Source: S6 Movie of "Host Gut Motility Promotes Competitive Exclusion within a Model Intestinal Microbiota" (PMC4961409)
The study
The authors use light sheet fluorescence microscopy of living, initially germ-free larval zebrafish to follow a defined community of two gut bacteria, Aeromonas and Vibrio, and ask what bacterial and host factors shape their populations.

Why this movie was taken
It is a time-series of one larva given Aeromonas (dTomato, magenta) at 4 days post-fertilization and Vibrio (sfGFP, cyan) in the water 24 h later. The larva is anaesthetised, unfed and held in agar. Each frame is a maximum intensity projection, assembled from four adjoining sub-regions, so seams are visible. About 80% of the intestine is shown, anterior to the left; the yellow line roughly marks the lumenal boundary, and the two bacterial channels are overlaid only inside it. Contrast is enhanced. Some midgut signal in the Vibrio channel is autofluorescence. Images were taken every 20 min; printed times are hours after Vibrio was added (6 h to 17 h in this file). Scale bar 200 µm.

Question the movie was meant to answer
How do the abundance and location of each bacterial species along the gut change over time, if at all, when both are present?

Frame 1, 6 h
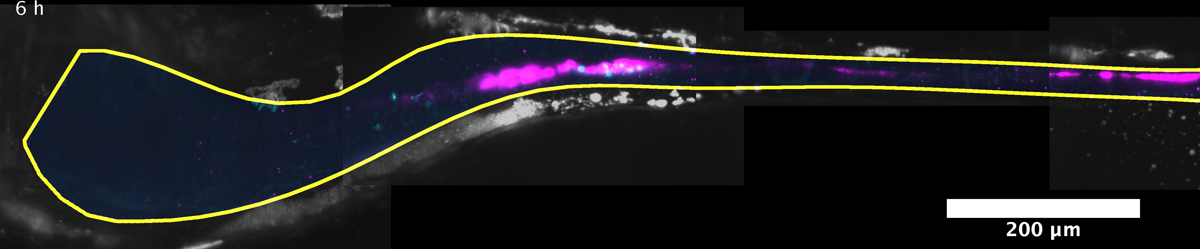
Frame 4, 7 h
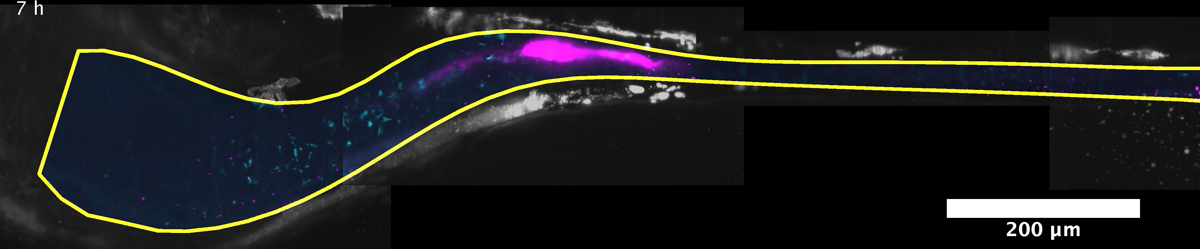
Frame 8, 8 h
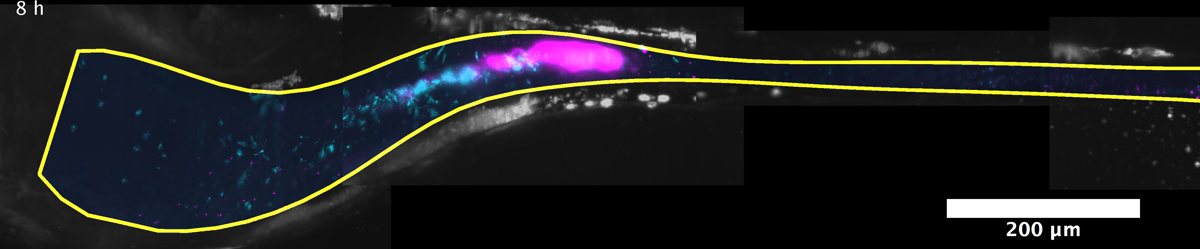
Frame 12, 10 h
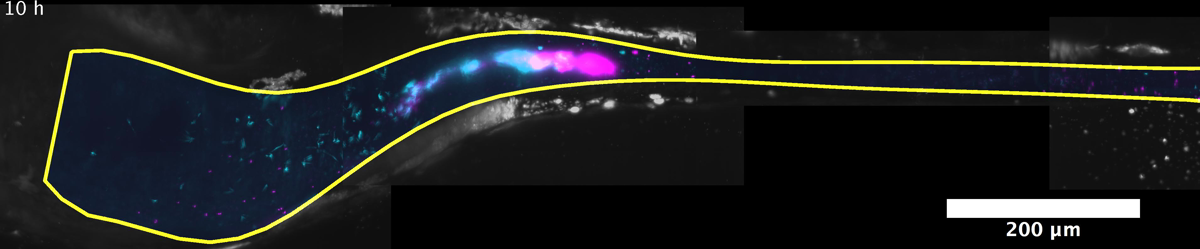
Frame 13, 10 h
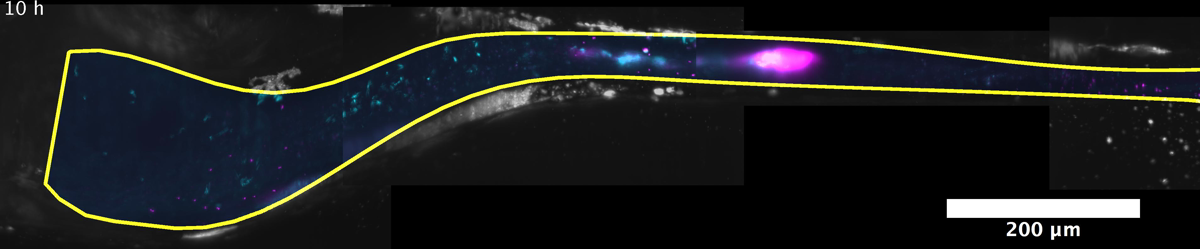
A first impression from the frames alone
Both species aggregate at the same site behind the bulb, and Vibrio rebuilds its cord there after Aeromonas has gone. Seen: the main Aeromonas mass sits here in frames 1-12, the mixed cord is here in frames 14-19, and a nearly pure Vibrio cord forms at the same place in frames 26-32. Free Vibrio thin locally as that cord thickens, mostly at its bulb-facing end. Inference: the site, through mucus supply, converging flow or a node of opposing contractions, may set where bacteria become bound, whichever species is present. Repeated loading then displacement (frames 12-13, 19-21, 32-33) would make it a collect-and-eject station. This differs from a species-specific clumping trait.

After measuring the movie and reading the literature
Two gut bacteria clump at one spot
In one fish larva, a gut bacterium that normally swims freely gathered once into a dense strand in the narrowing just behind the front gut chamber, where the other species had clumped hours before.

First, the limits. This is one larva and one clean event. No bead, mucus, flow or second-scale test of this larva exists in the files, and 0 of 2 Vibrio-alone movies show a cord here, though both are short single-plane views. The cause is therefore untested.

What is seen: the early Aeromonas mass and the late Vibrio cord both centre just behind the bulb, at x=546 and 517 px, with profile overlap 0.60. Between them the site was nearly empty of bright Vibrio: 74 px in frame 22 and 285 in frame 25, then 3650 in frame 26 and 6159 in frame 31. The later cord carries no detectable Aeromonas signal, and granular cells can be seen packing into it.

Several measurements cut against the first reading. Free Vibrio thin beside the cord, not at its bulb-facing end. The site is the largest but not the only place: smaller clumps persist further back, and Vibrio grows dense in the bulb, as it also does in S3, where the neck stays clear. 'Repeated' loading rests on one clean reload, and no Vibrio is seen to leave.

The cord brightened too fast for division alone, given the paper's 0.8 per hour, so cells probably gathered. The place is a taper in the hand-drawn lumen. I infer that contractions pack poorly swimming cells, perhaps in mucus, at the mouth of the narrow midgut.

This mechanism is largely in print. The source paper plots Aeromonas alone peaking here (Fig 2E), and S5 shows such a cluster. The nearest paper, PMC7112236, reports that Vibrio that cannot swim or follow chemical cues appears packed by contractions into midgut masses, with probable mucus, then expelled, as Aeromonas and Enterobacter are.

What is left as new is narrow: wild-type Vibrio doing so after Aeromonas has gone, in one larva. The source calls Vibrio planktonic, and alone its average density here is almost nil (Fig 2C). So the cells' state, or what Aeromonas left behind, may matter as much as the site. A further caution: the Methods exclude an autofluorescent midgut signal in the Vibrio channel of Fig 3A, the same fish, without saying where; part of the smooth signal could be that. The S5 Fig position plot for 10 fish could not be viewed and might show or rule out a minor peak.

Vibrio-alone and challenge time-lapse of this stretch in many larvae, with beads and a mucus label, would decide.

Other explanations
1. Template left by Aeromonas (about 15%): residual matrix, mucus or debris seeds the Vibrio cord. For: mixed cords here in frames 14-19; Vibrio alone is nearly absent here on average. Against: no detectable red in the later cord, and bright Vibrio area fell to 74 px in frame 22. Unlabelled matrix not excluded.
2. Long imaging, anaesthetic or failing motility in this larva traps Vibrio (about 12%). For: late timing; drawn lumen wider at x=640-880 (16-21 px in frames 4-12, 31-40 px in 26-32); near-static clumps at x=865 and 915. Against: streak-like free cells nearby. Not separable in one larva.
3. Autofluorescent material in the Vibrio channel (about 8% as main cause; likely contributes). For: Methods exclude a midgut autofluorescent signal in the Vibrio channel of Fig 3A, the same fish, without giving its position; signal already lies in the Aeromonas mass in frame 1. Against: cells seen packing in frames 24-27; fall of free cells beside the cord.
4. Chance or contraction snapshot (about 5%). For: the S7 clump moved between about x=461 and 714 within a minute (bar 261 px = 50 um) and left view. Against: 7 of 7 frames, about 2 h.

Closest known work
Nearest, PMC7112236 (opened): same Vibrio; non-motile and non-chemotactic mutants, and cells switched to non-motile in place, clump in the lumen, look mucus-associated, appear packed by contractions into midgut masses, are expelled and regrow; ret hosts rescue abundance. It states this mirrors Aeromonas and Enterobacter. Left as new: wild-type Vibrio, after Aeromonas, in one larva.
PMC4961409 (source, opened): Aeromonas peak at this site and its purging; not the later Vibrio cord.
PMC8514234 (opened by passages): eight strains; growth, fragmentation, aggregation, expulsion; no fixed anatomical site in the passages read.
PMC13229379 (opened by passages): Enterobacter aggregates in the unfed midgut and re-forms there after a rotifer passes; says low ciprofloxacin makes this Vibrio aggregate and be expelled. No untreated wild-type Vibrio cord in the passages read.
PMC10998401 (abstract only): E. coli accumulates in larval intestinal folds, not a lumenal cord.

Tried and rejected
Thinning mainly at the bulb-facing end: rejected, rho is positive there. Exclusive site: rejected, other clumps exist. Repeated independent loading: only 1 clean reload; frames 14-19 follow an incomplete displacement. Ejection of Vibrio: not seen. Threshold artefact: four thresholds give the same site. Aeromonas bleed-through: no red above background in the later cord. Autofluorescence as sole cause: cells seen packing, but a contribution remains possible. Lumen widening rests on a hand-drawn line. S1 right edge is bright throughout (saturated fraction 0.017-0.026), so S1 does not prove absence beyond its field. The S5 position is judged by eye relative to the bulb, because its 50 um bar looked inconsistent with the bulb size.

